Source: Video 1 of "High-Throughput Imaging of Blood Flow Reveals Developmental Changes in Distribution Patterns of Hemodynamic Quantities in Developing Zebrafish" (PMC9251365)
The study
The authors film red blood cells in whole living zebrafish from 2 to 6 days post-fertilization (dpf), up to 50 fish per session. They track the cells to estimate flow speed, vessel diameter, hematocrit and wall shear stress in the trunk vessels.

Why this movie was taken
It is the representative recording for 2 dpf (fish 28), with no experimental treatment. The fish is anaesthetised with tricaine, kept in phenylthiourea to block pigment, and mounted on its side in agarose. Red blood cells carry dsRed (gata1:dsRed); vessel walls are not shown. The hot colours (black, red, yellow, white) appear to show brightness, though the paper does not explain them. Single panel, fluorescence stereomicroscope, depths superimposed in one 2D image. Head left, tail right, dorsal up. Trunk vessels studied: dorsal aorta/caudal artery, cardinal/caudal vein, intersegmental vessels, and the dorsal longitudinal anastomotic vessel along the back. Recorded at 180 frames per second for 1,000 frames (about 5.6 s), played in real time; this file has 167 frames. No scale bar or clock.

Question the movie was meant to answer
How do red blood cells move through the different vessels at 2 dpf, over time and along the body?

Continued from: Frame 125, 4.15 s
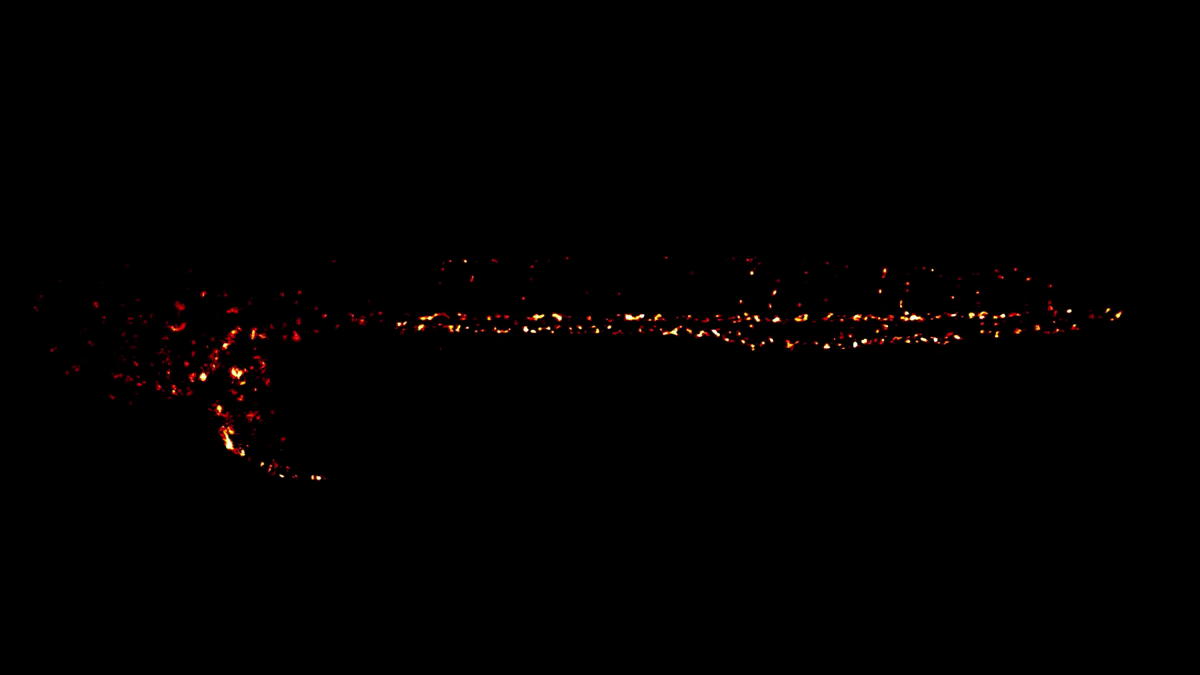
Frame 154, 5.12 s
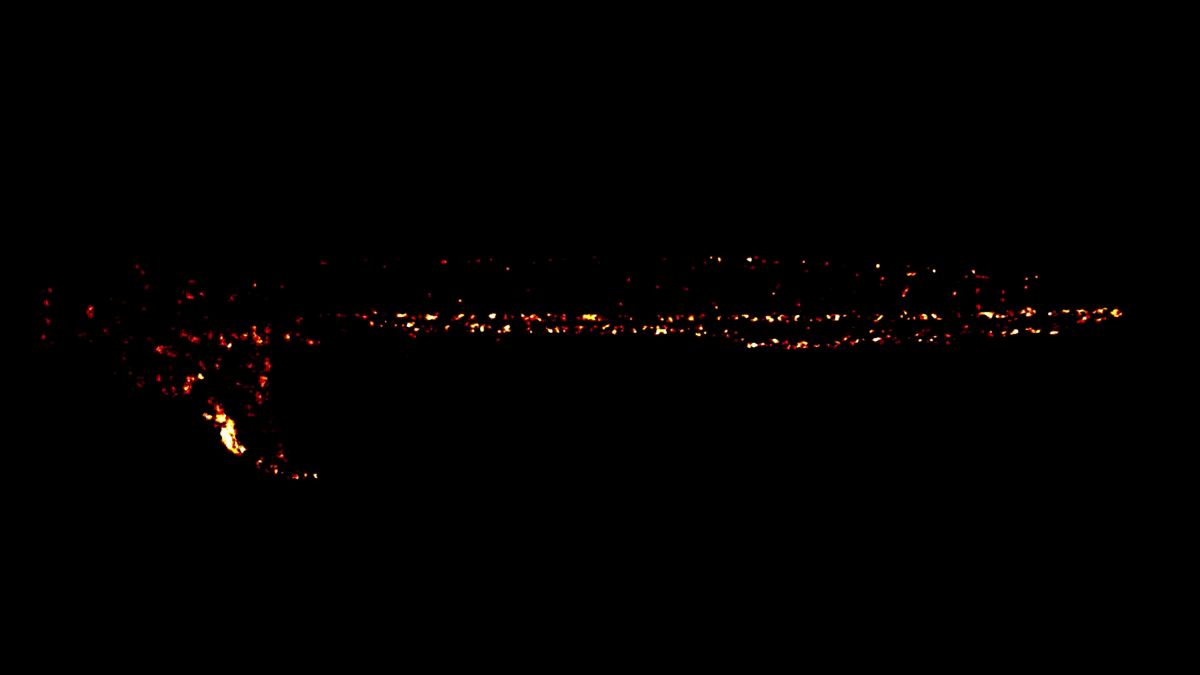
The heart keeps its steady rhythm of about three beats per second: the ventricle is full again at 4.95-4.98 s, roughly three beats after 4.01 s. This beat suggests that atrial contraction starts at the venous end. By 4.88 s a gap has opened between the inlet and the compact atrial mass, before a distinct ventricular crescent appears at 4.91 s. That order fits contraction starting at the inflow region, as filmed in zebrafish embryos [PMC3473062], though electrical activity is not visible here. Cells held at the inlet close the gap by 4.98-5.02 s, so atrial refilling overlaps ventricular ejection. The ventricle is nearly empty by 5.08-5.12 s, when the atrium already holds a dense new load.

The aorta and vein remain similarly populated but move differently. Anterior aortic cells creep until about 4.98 s, then surge roughly eight- to tenfold at 5.03-5.10 s, with a smaller surge down the tail; venous cells keep moving headward throughout. Cells in one caudal intersegmental vessel barely move from 4.88 to 5.02 s, but this is the slow phase of the aorta too, so it does not show that the pulse misses these branches.

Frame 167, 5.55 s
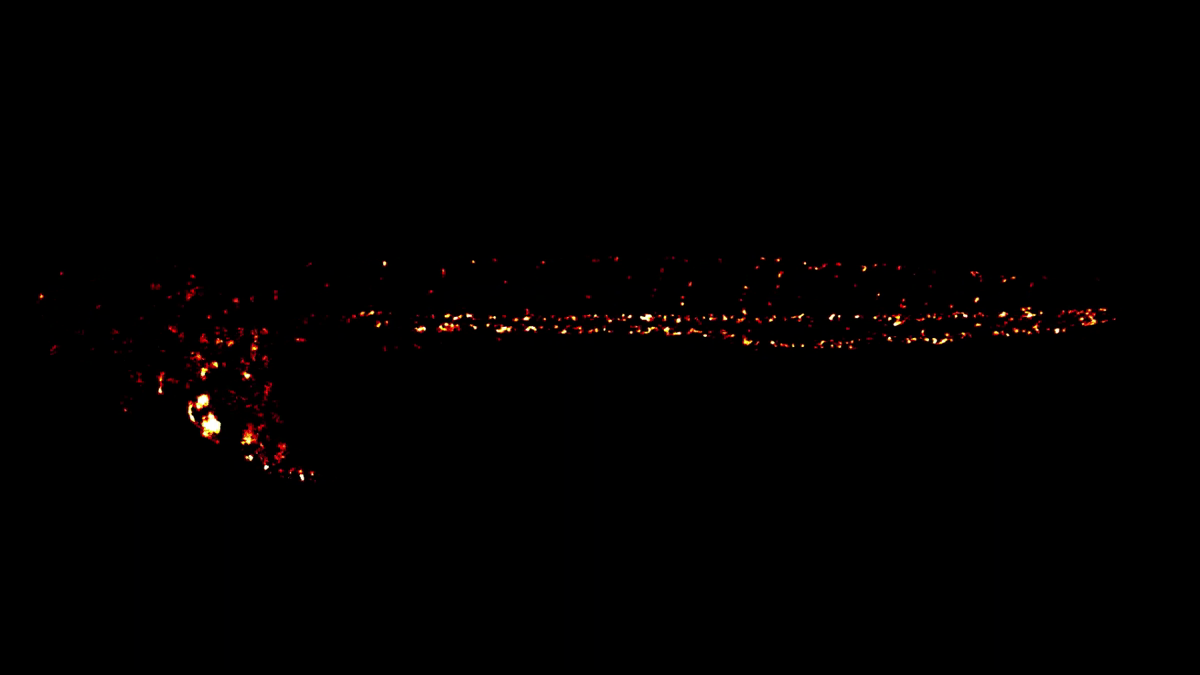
The heart completes another beat and is well into the next atrial contraction as the recording ends. The atrial mass grows headward by 5.18 s, and most of it occupies the ventricular crescent by 5.25 s, the heaviest red-cell load seen, about 20% above a typical beat. Ejection is advanced by 5.35 s, and at 5.42 s red cells line an arc beyond the heart, probably the outflow tract and aortic arches, while the atrium refills. By 5.55 s a thin ventricular crescent again lies ahead of a compact atrial mass, and cells gather at the inlet. Counted from 1.10-1.14 s, about 13 beats average roughly 0.32 s, without visible slowing.

The aorta surges once more at 5.37-5.43 s, while venous cells move steadily headward. A file of cells in the most crowded caudal intersegmental vessel persists from 5.18 to about 5.35 s, then thins; this vessel has been well filled for most of the movie, with cells moving both ways, so it is probably a well-fed arterial-venous pair seen side-on. Over the whole movie, pulsation is strongest in the heart and anterior aorta, weaker in the caudal artery, visible as speed changes in many branches, and gentlest in the vein near the heart.

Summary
At 2 dpf, the zebrafish heart drives dsRed-labelled red cells through a closed circuit: down the aorta and caudal artery, around near the tail tip, and back through the veins. Red cells collect in the presumed atrium (0.00, 1.27 s), cross into the ventricle (0.10-0.13 s; 2.04-2.07 s) and leave through the outflow region (0.20-0.30 s) while the atrium refills. At 5.55 s the next transfer is underway. The beat is even: 17 ventricular fillings give 0.32 s per beat (about 187 per minute), with no slowing. Transfer takes about a quarter of the beat and ejection about a third. Chamber identities are inferred, since walls are unlabelled.

Aortic cells creep before each ejection and then surge tailward, never stopping or reversing between frames. Venous cells move headward throughout. Many intersegmental cells speed up about two- to fourfold after ejection. Aorta and vein stay similarly populated, which shows no build-up of red cells but does not measure output.

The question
The movie answers this well for speed. Speeds are in somite lengths, judged from intersegmental vessel spacing, since there is no scale bar.

Over time, anterior aortic flow swings from about 3 somite lengths per second just before ejection to roughly 25 or more at its peak; the peak is approximate because cells then move far between frames. The vein near the heart moves at about 7-9 per second with little pulsation.

Along the body, the slow-phase aortic speed is the same, but the peak falls toward the tail to less than half its anterior value. The surge also starts about 0.03 s later in the tail, close to the time resolution. Damping by compliant vessels and blood leaving through branches could both contribute. Venous flow pulses most near the tail, changing about twofold, and is smoothest near the heart, as if the pulse crosses the tail and fades on its way back.

Branches are sparse, and many share the pulse with smaller swings. Diameter and wall shear stress cannot be judged here.

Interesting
First, the heart beats evenly, but its red-cell load varies. The beat at 2.41 s carries about 30% less dsRed signal than usual and that at 5.28 s about 20% more, while aortic speed is not clearly reduced after the light beat. Uneven delivery of red cells is more likely than a weak stroke. Confidence is moderate, because display saturation hides part of the signal. Whole-chamber dsRed could be compared with ventricular volume in a myl7 reporter fish.

Second, intersegmental vessels already divide by direction. Of 24 positions, about 12 carry cells mainly ventrally, 10 mainly dorsally, and 2 both ways, probably left-right pairs superimposed. In places cells climb one vessel, run along the dorsal vessel and descend another. This fits the near-equal artery-vein balance known for the trunk [PMC6737902]. Confidence in direction is high, in identity moderate; an arterial reporter such as flt1 would test it.

Third, cells repeatedly crowd the venous inlet as the atrium empties (1.07, 2.07, 4.88 s), suggesting that atrial contraction briefly stops inflow. Confidence in the crowding is high, in its cause moderate; slight reflux is an alternative, and a few cells do slip back toward the venous end after transfer. Fast light-sheet imaging of heart wall and red cells would separate these.

